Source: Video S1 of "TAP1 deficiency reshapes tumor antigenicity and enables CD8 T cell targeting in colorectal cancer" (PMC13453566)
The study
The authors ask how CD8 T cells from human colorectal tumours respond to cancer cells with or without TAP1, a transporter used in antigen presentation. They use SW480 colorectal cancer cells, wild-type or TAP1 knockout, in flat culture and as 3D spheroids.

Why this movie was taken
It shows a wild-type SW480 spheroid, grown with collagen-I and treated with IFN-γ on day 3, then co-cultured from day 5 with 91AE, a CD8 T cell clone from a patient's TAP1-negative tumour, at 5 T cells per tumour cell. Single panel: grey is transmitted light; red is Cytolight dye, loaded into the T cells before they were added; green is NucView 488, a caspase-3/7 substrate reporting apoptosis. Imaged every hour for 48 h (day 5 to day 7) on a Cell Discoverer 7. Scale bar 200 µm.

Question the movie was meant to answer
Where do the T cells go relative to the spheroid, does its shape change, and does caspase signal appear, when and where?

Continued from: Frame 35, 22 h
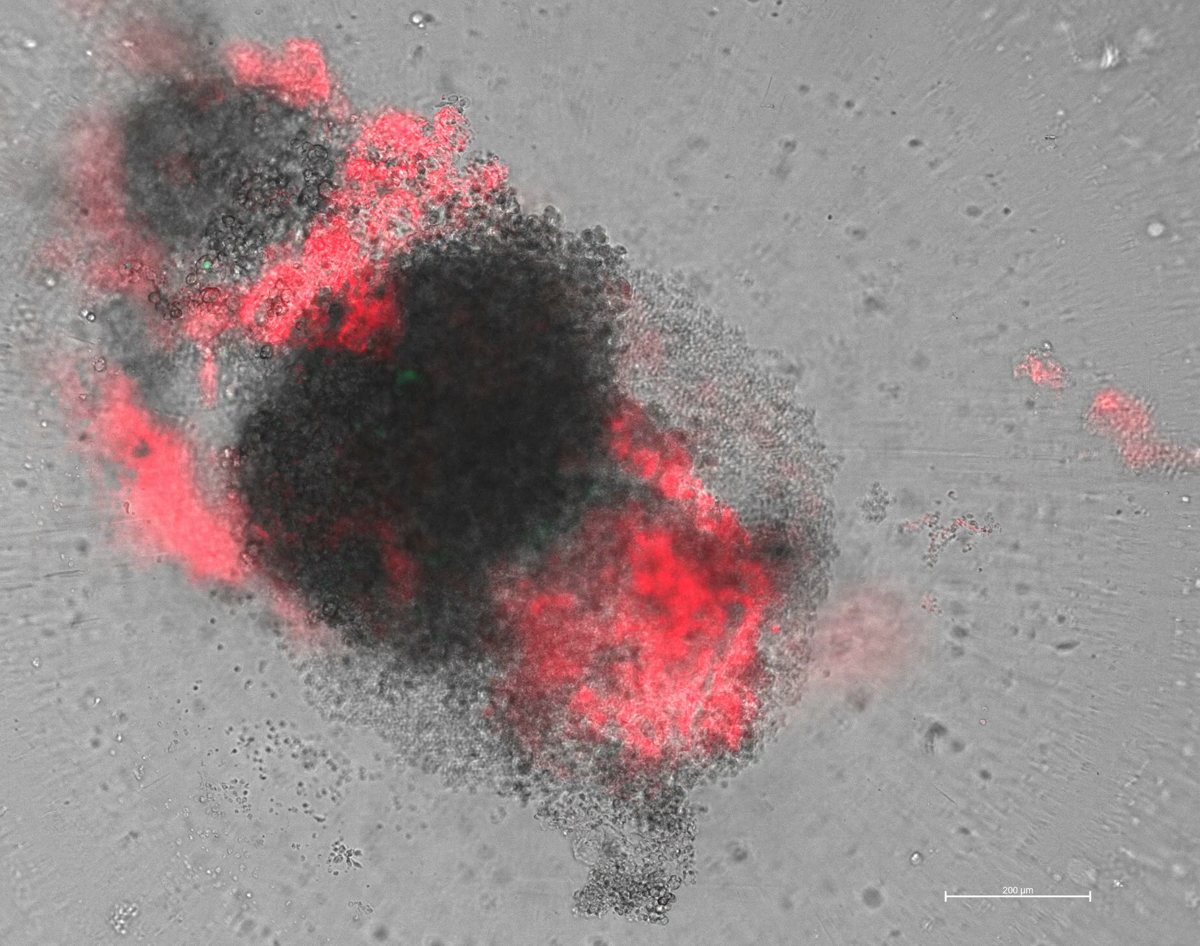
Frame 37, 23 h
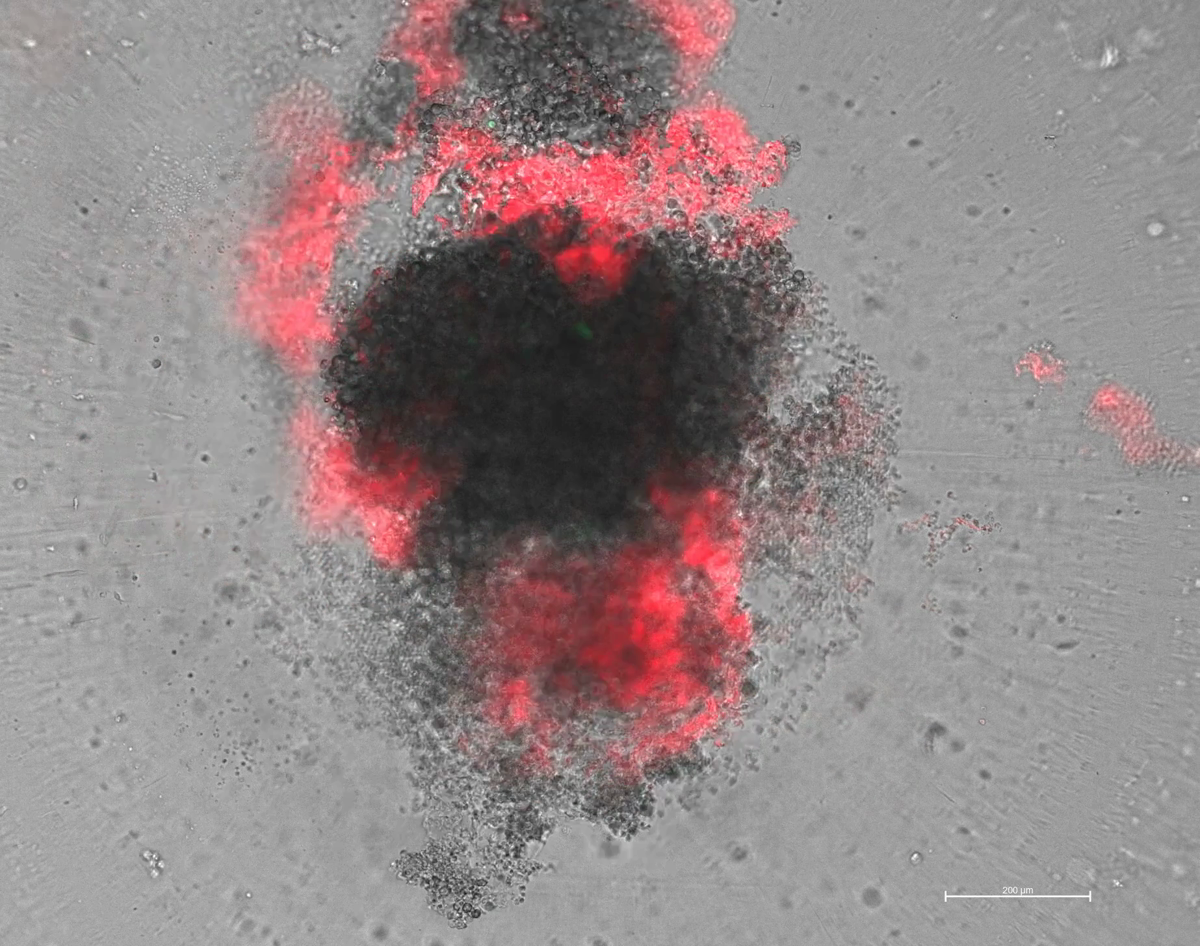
The tumour and its attached T cells swing round as one assembly, by about 35-40° within this hour, while caspase-3/7 activity does not spread. The smaller mass travels nearly 500 µm and the spheroid about 200 µm around the large T cell aggregate, and the tail of rounded cells sweeps the opposite way. The distant T cells stay put, so flow or gel release probably drives the turn.

The NucView patch turns with the spheroid and stays roughly 50 µm beyond the wedge's tip, so those dying cells are held in or on the tumour and the T cells are not advancing on them. The haze at the aggregate's interface is no stronger, which weakens the idea of a second killing zone.

A brighter Cytolight wedge now overlaps the opposite flank, about where dim patches sat at 22 h, so turning or refocusing may explain it better than new entry. Gaps open between the spheroid and its loose outer fringe, probably from shear on weakly adherent cells, while the core stays dense.

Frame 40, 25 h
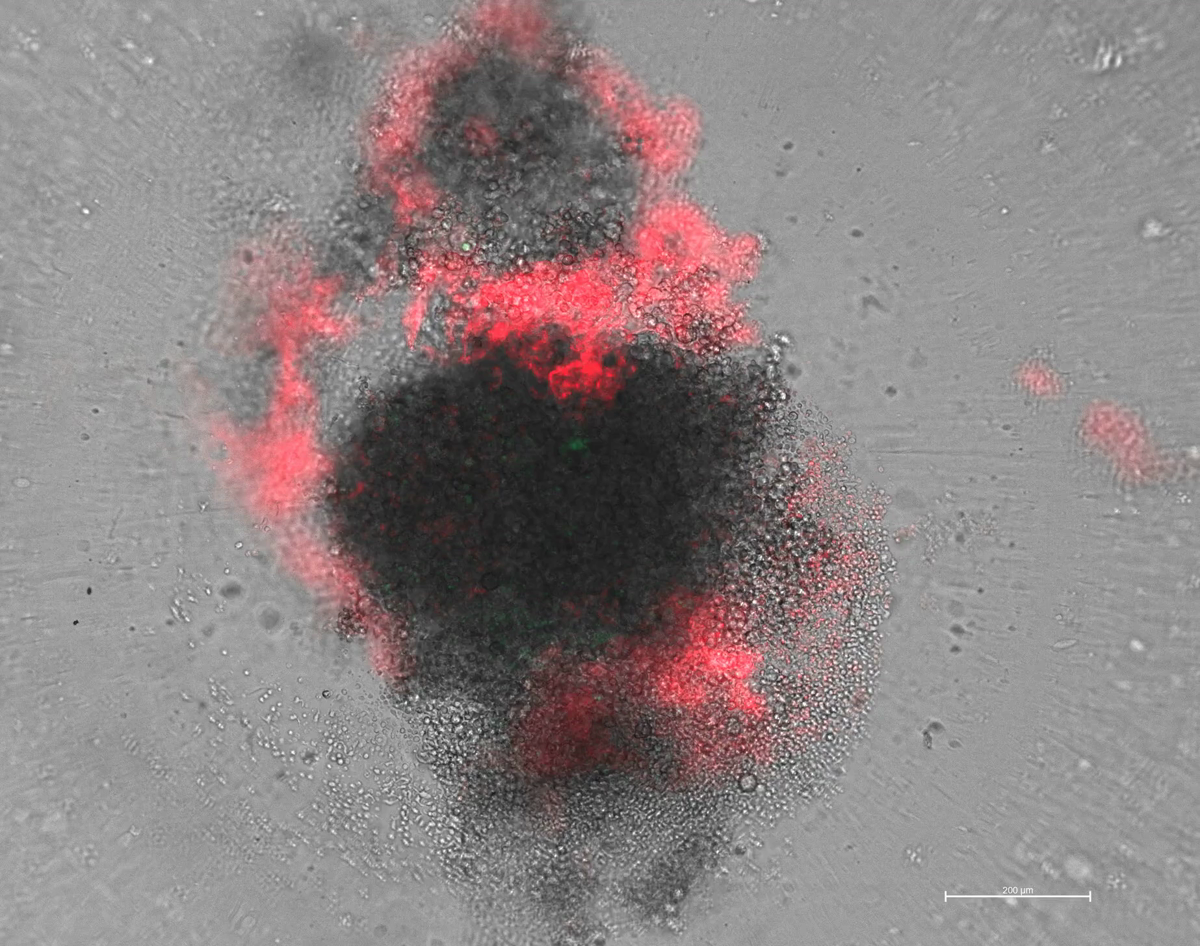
The caspase-3/7 response is still focal, but a second site now looks more credible. NucView haze where the spheroid meets the large T cell aggregate spreads into two faint patches at 24 h, with the spheroid almost still, and both remain at 25 h. My 23 h note discounted this zone too soon. Contact killing could explain it, but so could dying T cells or older death coming into view. The first NucView patch stays about 50-60 µm beyond the wedge's tip, so T cells are still not visibly advancing on it.

Between 24 and 25 h the spheroid, smaller mass and wedge shift together by about 140 µm. The Cytolight wedge on the opposite flank shrinks to a marginal strip, favouring turning over entry. Focus also changes, so newly sharp Cytolight specks over the core and single rounded cells in the fringe need not be new infiltration or shedding. The gap beside the fringe has already narrowed at 24 h, suggesting loosely tethered cells flexing back. The core remains dense.

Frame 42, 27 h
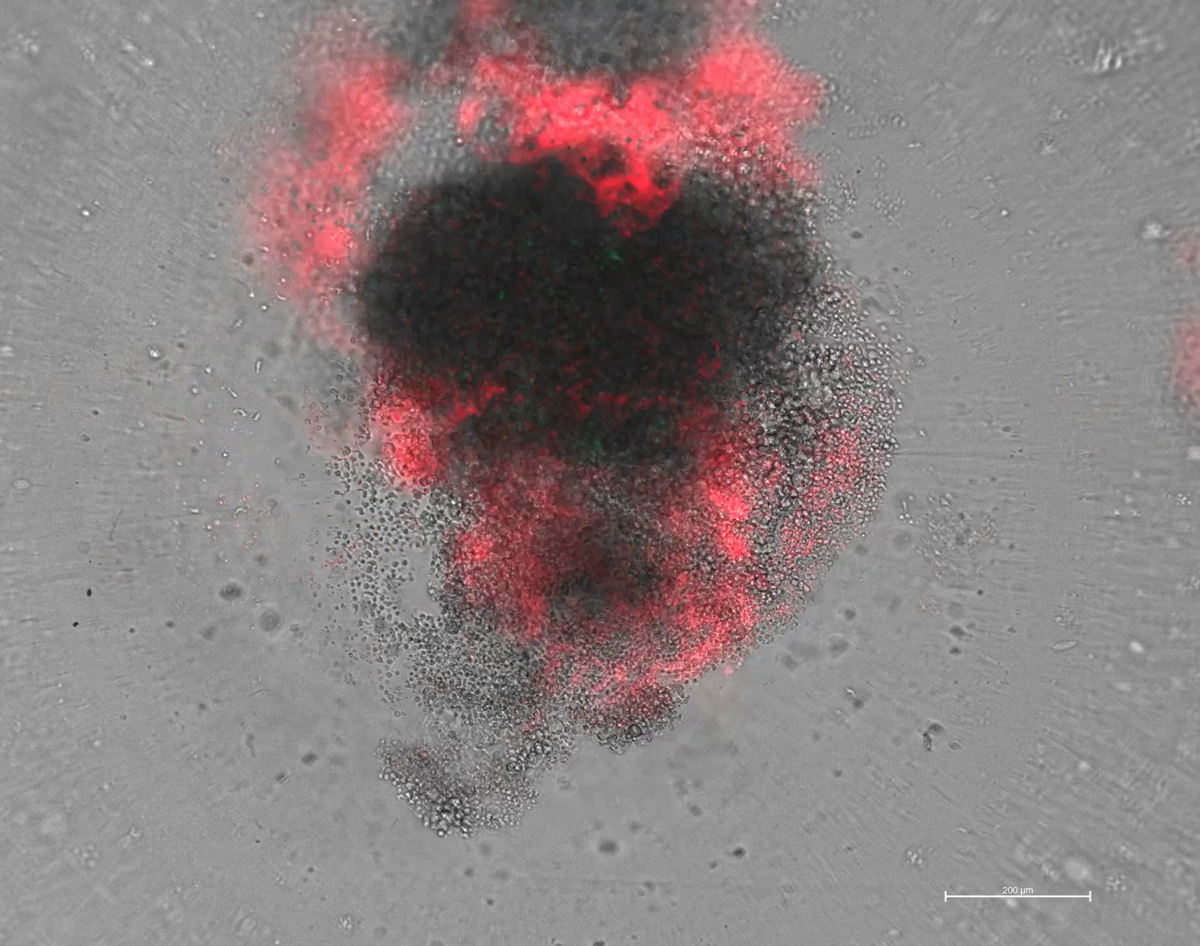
Caspase-3/7 activity remains focal, but its sites now look more securely part of the tumour. The NucView patch beyond the T cell wedge, a fainter point deeper over the core and the two patches near the large T cell aggregate all keep roughly their places on the spheroid as it moves about 270 µm. They therefore mark cells held in or on it, though whether tumour or T cells is unresolved. The wedge's tip is perhaps slightly nearer its patch, too little to show advance given the softer focus.

The distant T cell clusters also move about 150 µm, while debris stays fixed, so flow or gel displacement probably carries everything. The spheroid keeps its size and outline and turns by less than 10°, while the large aggregate broadens into a ring around unlabelled cells, and Cytolight strands appear along the adjoining tumour border. Tilting of the aggregate or a change of focus explains this more simply than new recruitment or infiltration. The flank band splits and the rounded-cell fringe opens gaps, probably through weak adhesion under shear. The dense core shows no break-up.

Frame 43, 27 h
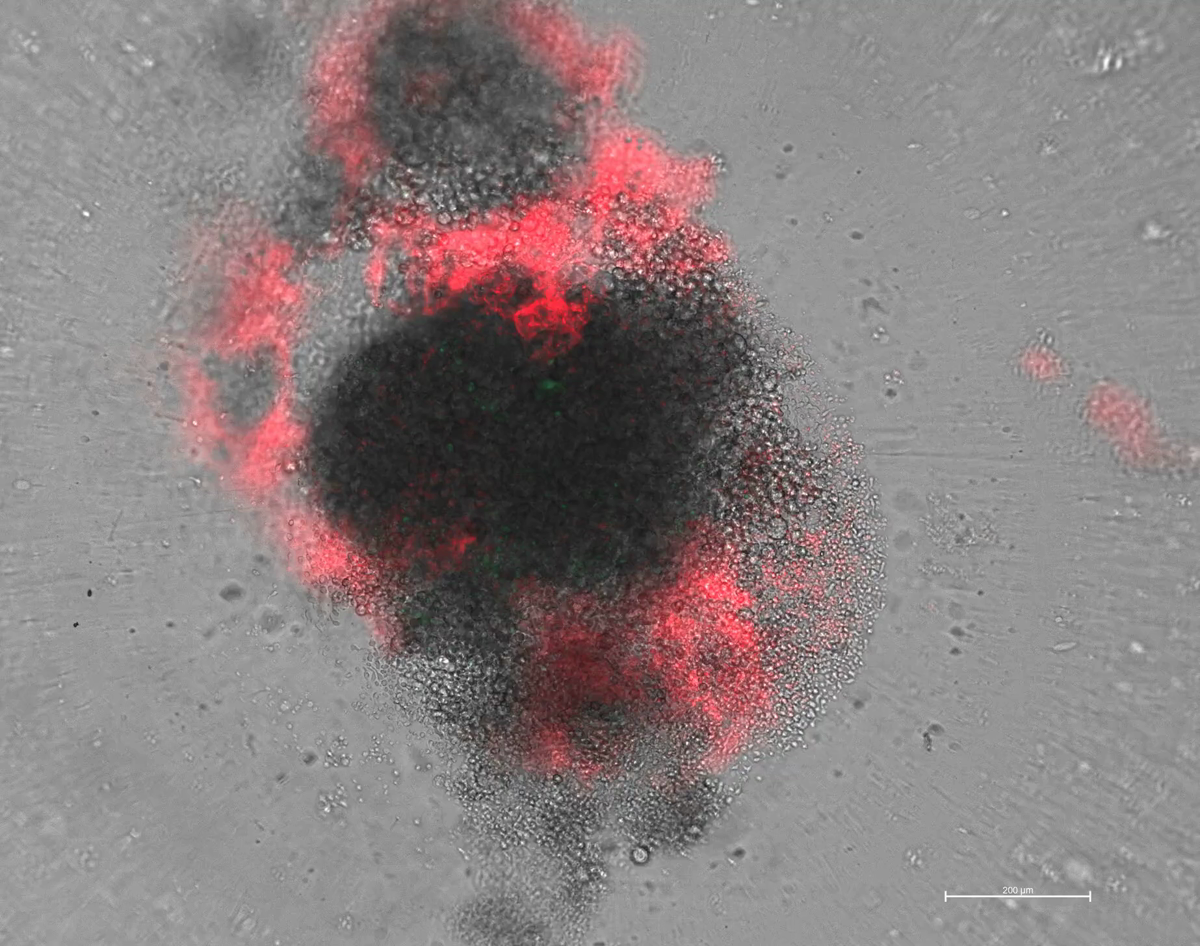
The caspase-3/7 response stays focal while the T cells and tumour are carried about 200 µm, largely reversing the previous shift. The distant T cells move at least as far in a similar direction while debris stays put, supporting flow or gel displacement rather than T cell pulling.

The main NucView patch remains about 40 µm beyond the T cell wedge. At least two faint points across the core turn with it by roughly 10°, keeping nearly the same spacing. These look like the same dying cells held in or on the spheroid; extra specks may simply be sharper in this focal plane.

The refocused wedge resolves into a Cytolight mesh around unlabelled rounded cells, suggesting T cells interleave with tumour cells at this margin, although overlap in depth could mimic it. The large aggregate's ring opens while the flank band now appears ring-like, probably through tilting and shear. The core remains dense, without visible break-up or clear inward T cell advance.

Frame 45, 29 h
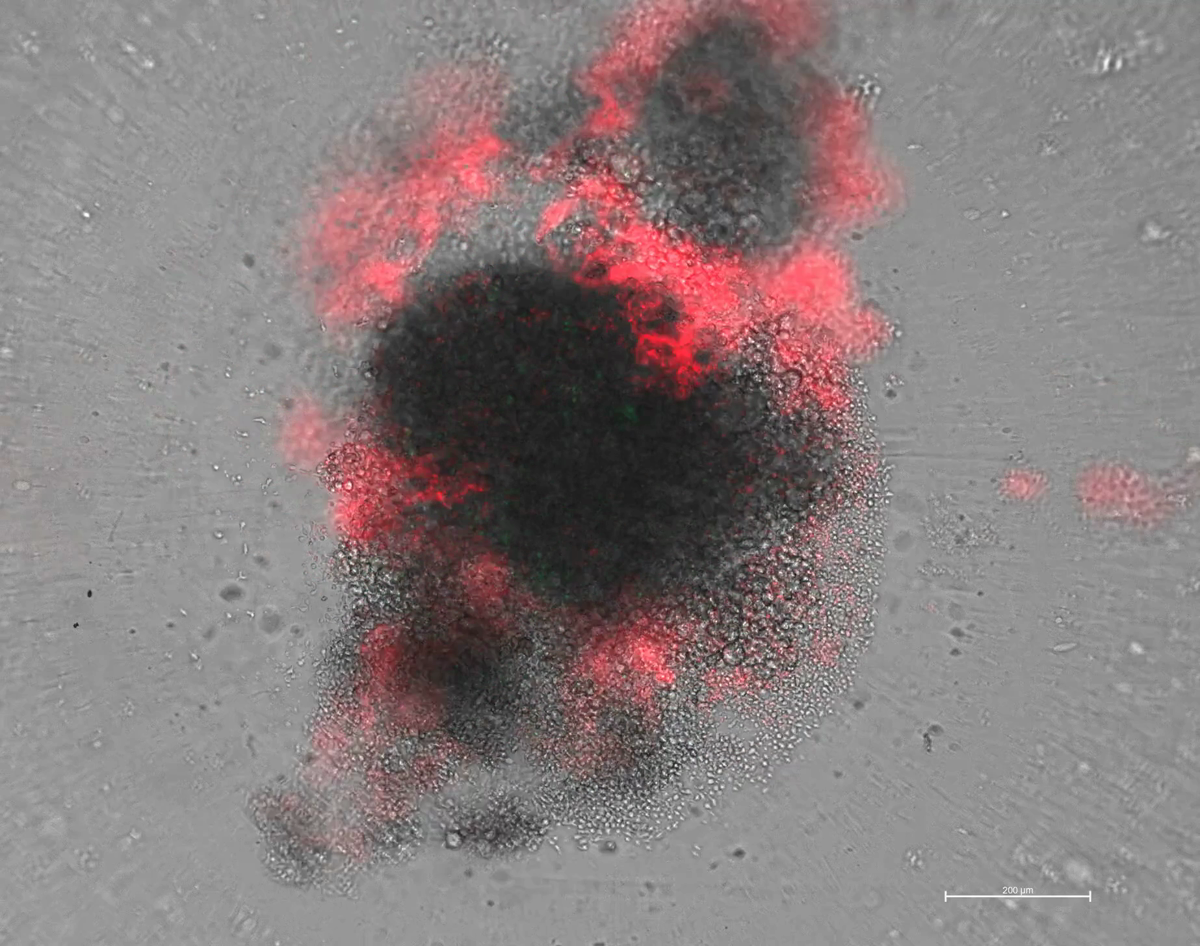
The spheroid and its T cells are being turned together, with no new wave of death or T cell entry. The smaller mass swings about 350 µm and the trailing rounded cells sweep the opposite way. The distant T cells move roughly 90-170 µm in a direction that fits the same rotation, although debris stays fixed, so swirling medium or gel probably drives the turn rather than T cell pulling.

The main NucView patch and several fainter points turn by about 35° in roughly the same pattern, so these are probably the same caspase-3/7-active cells held in or on the tumour. The Cytolight wedge turns through the same angle and keeps its distance from the patch. T cells and dying cells are therefore fixed to the same piece of tissue, and the wedge is neither advancing on the dying cells nor sliding away from them.

Shear or tilting probably explains why the large T cell aggregate and flank band separate into patches among loose rounded cells. The dense core stays intact.

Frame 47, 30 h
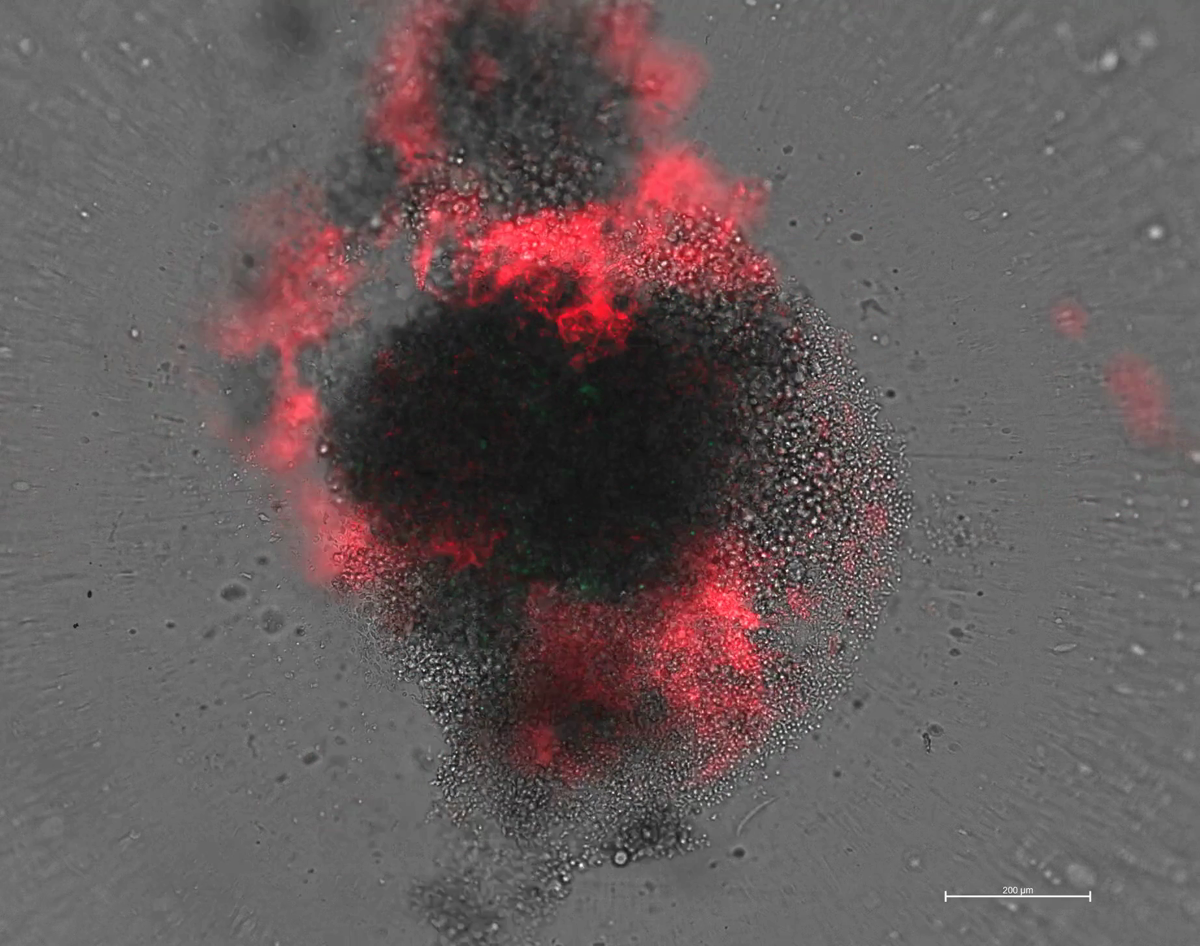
The tumour and its T cells turn together again, by roughly 30°, and neither killing nor T cell entry visibly expands. The smaller mass swings nearly 300 µm, the trailing rounded cells sweep the opposite way, and the distant T cells travel about 130-240 µm in the same rotational sense, again pointing to swirling medium or gel.

The main NucView patch and the fainter points along the core's opposite margin turn with the spheroid, so they are probably the same caspase-3/7-active cells. The Cytolight wedge swings back with them and ends in the same place relative to the patch as at 27 h. This argues that the wedge T cells are anchored to the tumour margin and carried by it, without attacking or leaving the nearby dying cells.

The T cell patches opposite the smaller mass crowd back together, so their separation at 29 h was at least partly reversible. Rounded cells form a broader, sharper fringe on one flank. Loosening of weakly adherent cells is possible, but refocusing and turning could also reveal them. The dense core persists.

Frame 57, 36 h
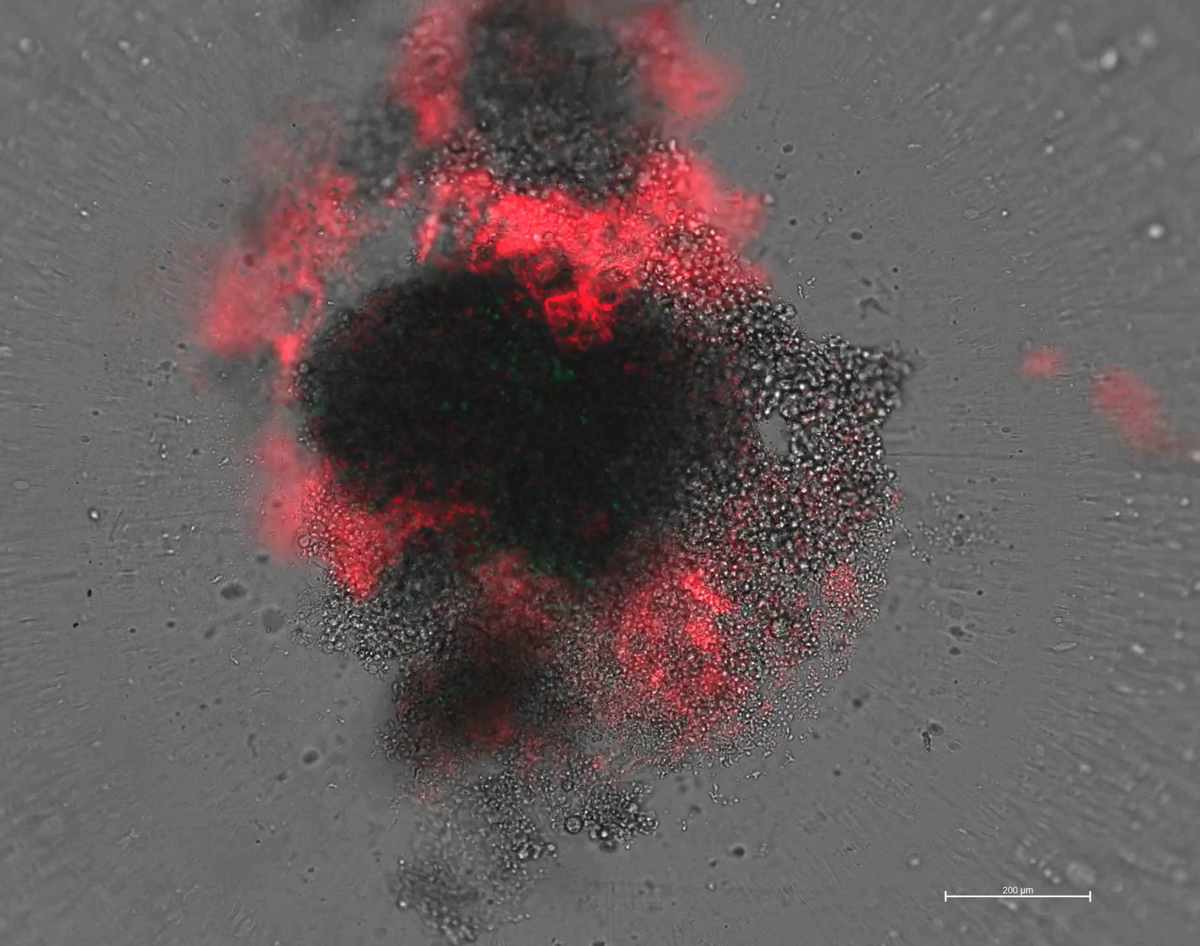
Caspase-3/7 activity is recruiting more cells, while the tumour and its T cells mostly rock back and forth without visible entry. From 34 h, several small NucView points appear between the main patch and the nearby core margin, and they remain at 35 and 36 h as the spheroid changes orientation. The share of the core with signal rises from about 2.5 to 4% and distinct points from about 23 to 37, at similar focus, so refocusing alone is an unlikely cause. The signal is concentrated within about 60 µm of Cytolight-bearing margins and almost absent from the core beyond 100 µm. That pattern fits a T cell effect acting locally, but the points carry no obvious Cytolight, their identity is unresolved, and the wedge keeps its distance of about 40-50 µm from the patch.

The assembly turns at 32 h, turns back by 34 h, then partly turns again. The T cell patches opposite the smaller mass part and crowd together in step, so this is reversible tilting or shear. The rounded-cell fringe, though, forms a clumped, protruding edge at 34 h that persists, with a hole by 36 h. This suggests weakly adherent cells rearranging, not break-up of the dense core.

